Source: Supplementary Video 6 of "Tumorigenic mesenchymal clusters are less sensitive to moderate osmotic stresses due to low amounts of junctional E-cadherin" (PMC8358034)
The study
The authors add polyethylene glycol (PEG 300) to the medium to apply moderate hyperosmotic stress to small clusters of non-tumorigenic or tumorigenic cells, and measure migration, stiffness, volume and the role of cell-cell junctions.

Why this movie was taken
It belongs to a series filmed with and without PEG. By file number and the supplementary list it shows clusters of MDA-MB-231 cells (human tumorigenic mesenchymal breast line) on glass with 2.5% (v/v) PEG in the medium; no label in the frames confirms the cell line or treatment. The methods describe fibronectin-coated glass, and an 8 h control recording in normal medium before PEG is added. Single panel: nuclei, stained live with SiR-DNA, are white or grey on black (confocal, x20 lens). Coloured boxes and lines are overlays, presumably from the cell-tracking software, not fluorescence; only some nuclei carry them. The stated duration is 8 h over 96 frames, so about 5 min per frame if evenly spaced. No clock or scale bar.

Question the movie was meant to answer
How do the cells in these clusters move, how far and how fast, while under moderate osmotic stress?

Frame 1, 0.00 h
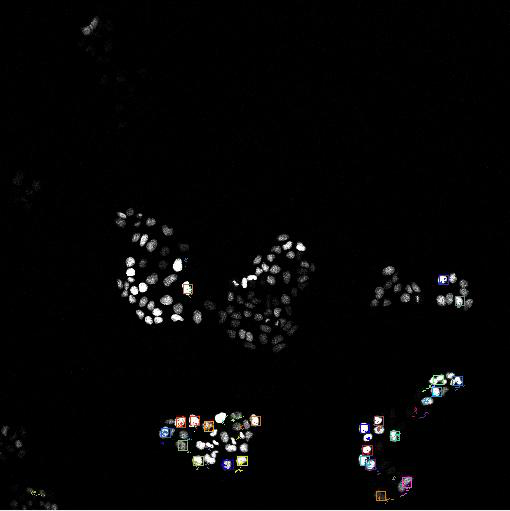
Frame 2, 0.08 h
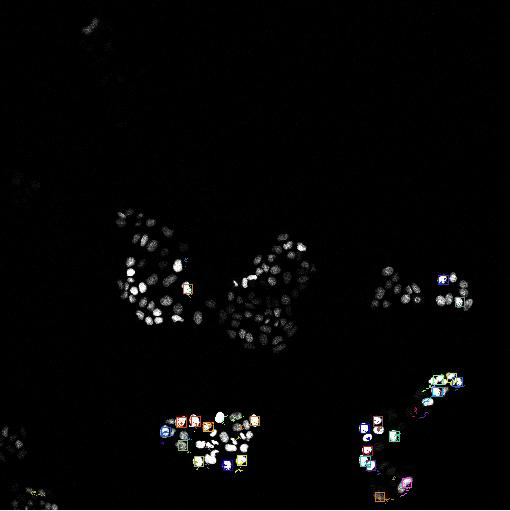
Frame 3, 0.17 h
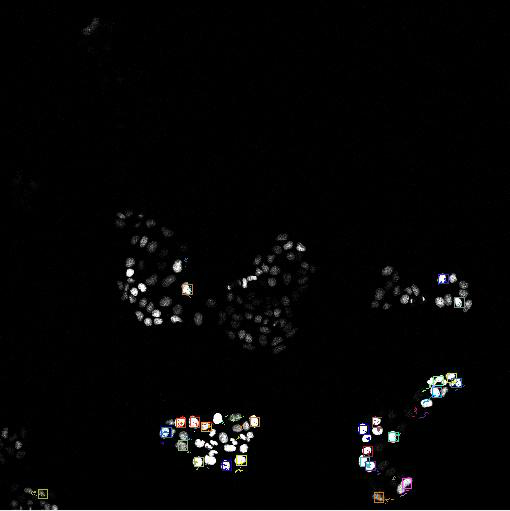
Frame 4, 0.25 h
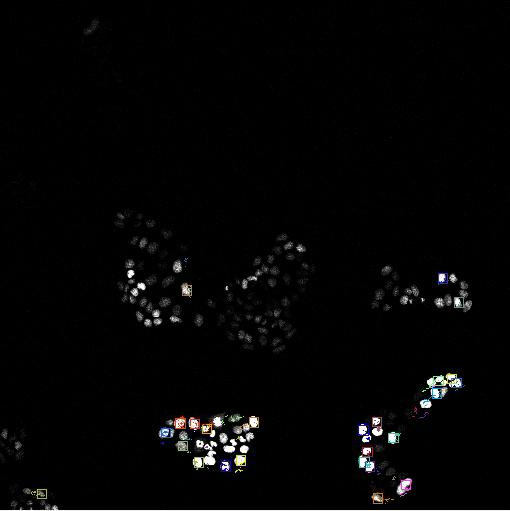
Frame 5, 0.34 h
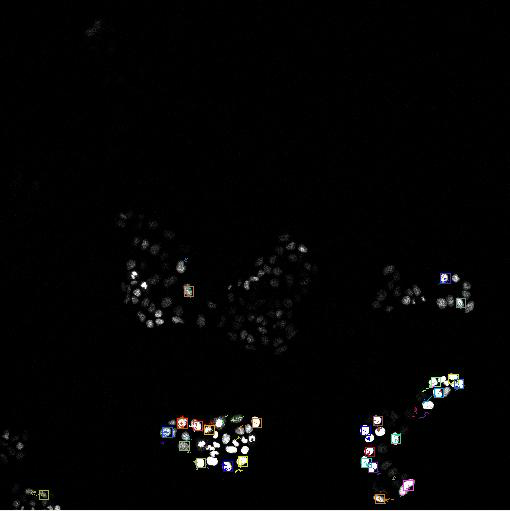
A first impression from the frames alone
An early burst of anaphases, then a long quiet interval and only isolated divisions. Seen: by my notes about fifteen probable anaphases fall between 0.08 and 1.6 h, then the next clear ones come near 3.4, 5.7 and 7.2 h. The arc stays bright almost throughout and follows the same pattern on very small numbers: two near 1.18 and 1.52 h, then one near 5.7 h. Known: hyperosmotic stress can delay G2 cells before mitosis through stress kinases such as p38, while cells already committed finish dividing. Inference: if PEG was added shortly before recording, the burst could be committed cells completing mitosis and the gap a block to new entry, with late divisions as recovery. Rivals: dimming hides later divisions, light dose or SiR-DNA itself (far-red Hoechst-type dyes are reported to damage DNA and delay G2) blocks entry, or chance.

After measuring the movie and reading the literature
Cell divisions crowd into the first ninety minutes
In one film, 18 of the 29 cell divisions I could see fell in the first 1.6 of 8 hours and the rest were spread thinly afterwards, but the film cannot show that osmotic stress caused this, because it has no matched control and the identical file is also published as a different cell line.

What is missing comes first. The causal claim needs a same-field recording without PEG, a known time of PEG addition and a second nuclear marker; none exists here. The labelled cell line is also unreliable: Supplementary Video 6 (MDA-MB-231 + PEG) and Video 2 (MDCK + PEG) are identical in 96 of 96 frames. The paper plots opposite migration responses for those lines (Fig 4), so nothing here can be assigned to one of them.

Dividing cells condense their chromosomes into a bright ring and plate that splits. I count 29 such splits, 18 of them in the first 1.6 of 8 h. That excess is strong (p<0.0001). It would survive 20 missed later divisions (p = 0.008), and it holds in the lower island, where later mitoses should have stayed visible. Fading is severe in the upper islands, so their late counts are minimum values.

The rest of the claim is weaker. I find 11 later divisions, not about three, and two unresolved plates. Their spread fits a steady low rate (p = 0.44), so a distinct quiet interval followed by recovery is not established. The longest empty stretch is 4.2-5.8 h.

My first reading was local bunching, and one test went partly against it. Early fractions differ between islands (p = 0.035), but only because upper-right has 1 of 7 early. The other four islands agree, 17 of 22 early. A shared cause in those four is therefore as compatible with the data as coincidence.

Shared causes include PEG, the dye with light, and synchrony from handling. Against a rapid osmotic block, cells enter mitosis until about 1.4 h, while Wheatley describes almost immediate cessation; in favour, he describes recovery after hours (PMC2009059). SiR-DNA lowers mitotic entry while G2 cells proceed, though mostly after 4 h (PMC5962532). PEG 300 slows the MDA-MB-231 cycle over days (PMC8242012). In the no-PEG MCF-10A film one cluster shows a division near frame 15 and the next clear ones near frame 34; that is too few cells to decide.

The source paper does not report or plot divisions in the text passages and Figs 1, 4 and 5 that I examined.

In short, an early excess of divisions in this one movie is seen; a true gap is not shown; the cause is untested. The useful by-product is the duplicated video.

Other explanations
1. Osmotic slowing of mitotic entry after committed cells divide, then recovery (about 25%). FOR: PEG is said to be added between the two 8 h recordings; 17 of 22 divisions in four islands are early; Wheatley describes mitotic inhibition and recovery several hours later, and divisions return at 3.4 h. AGAINST: entry into mitosis continues to about 1.4 h, whereas Wheatley describes almost immediate cessation; upper-right does not follow; S3 without PEG has a gap too. NEEDED AND NOT RUNNABLE: same-field control, known PEG time, p38 inhibitor.
2. SiR-DNA and light (about 20%). FOR: PMC5962532 shows falling mitotic entry while G2 cells proceed; dye imaging lasted at least 16 h in this paper. AGAINST: that effect was strongest after 4 h or more, and by the stated design the dye was probably already present for 8 h. NEEDED: another nuclear marker.
3. Partial synchrony from handling or starvation (about 10%). Overnight starvation is described for volume and stiffness samples, not for migration movies.
4. Fading alone (about 5%). AGAINST: the lower island falls from 8 to 3 while mitoses should remain visible, and 20 missed divisions would not erase the excess. FOR: the dim upper islands are surely undercounted late.

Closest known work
PMC2009059 (Wheatley 1973, opened, abstract-length): hypertonic medium stops mitotic division almost at once, metaphases may accumulate, cells recover hours later. Same: mitotic inhibition and recovery. Differs: here divisions continue for about 1.5 h and no general metaphase build-up was noticed (not measured).
PMC5962532 (opened by passages): SiR-Hoechst lowers mitotic entry, most after 4 h, while G2 cells proceed. Same: dye and falling entry. Differs: RPE1/U2OS, no PEG, slower.
PMC8242012 (opened by passages): PEG 300 prolongs or arrests the cycle of MDA-MB-231 cells, reversibly. Same: osmolyte and labelled line. Differs: 90 h scale, 30 min frames; the passages read do not describe an early burst and gap.
PMC10509460 (opened by passages): SiR-DNA with light impairs chromosome segregation; not entry timing.
Left as new: only this movie's particular timing, with no cause shown.

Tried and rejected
My own first wording, that the burst belongs mainly to two islands: withdrawn, since four of five islands are mostly early and do not differ. Automatic detection in the first 20 frames: swamped by fading. Fade scaling as a visibility test: fails in upper-right, predicted 1.8 although six later mitoses were seen. S2 as a repeat: identical file. S1 and S5 as no-PEG controls: too dim, crowded or covered by overlays. Statistics on S3 and S4: candidates mixed with focus changes and debris. Rate per cell-hour: not computed, nuclei cannot be counted reliably as they fade. EGTA movies not opened (limit of five).

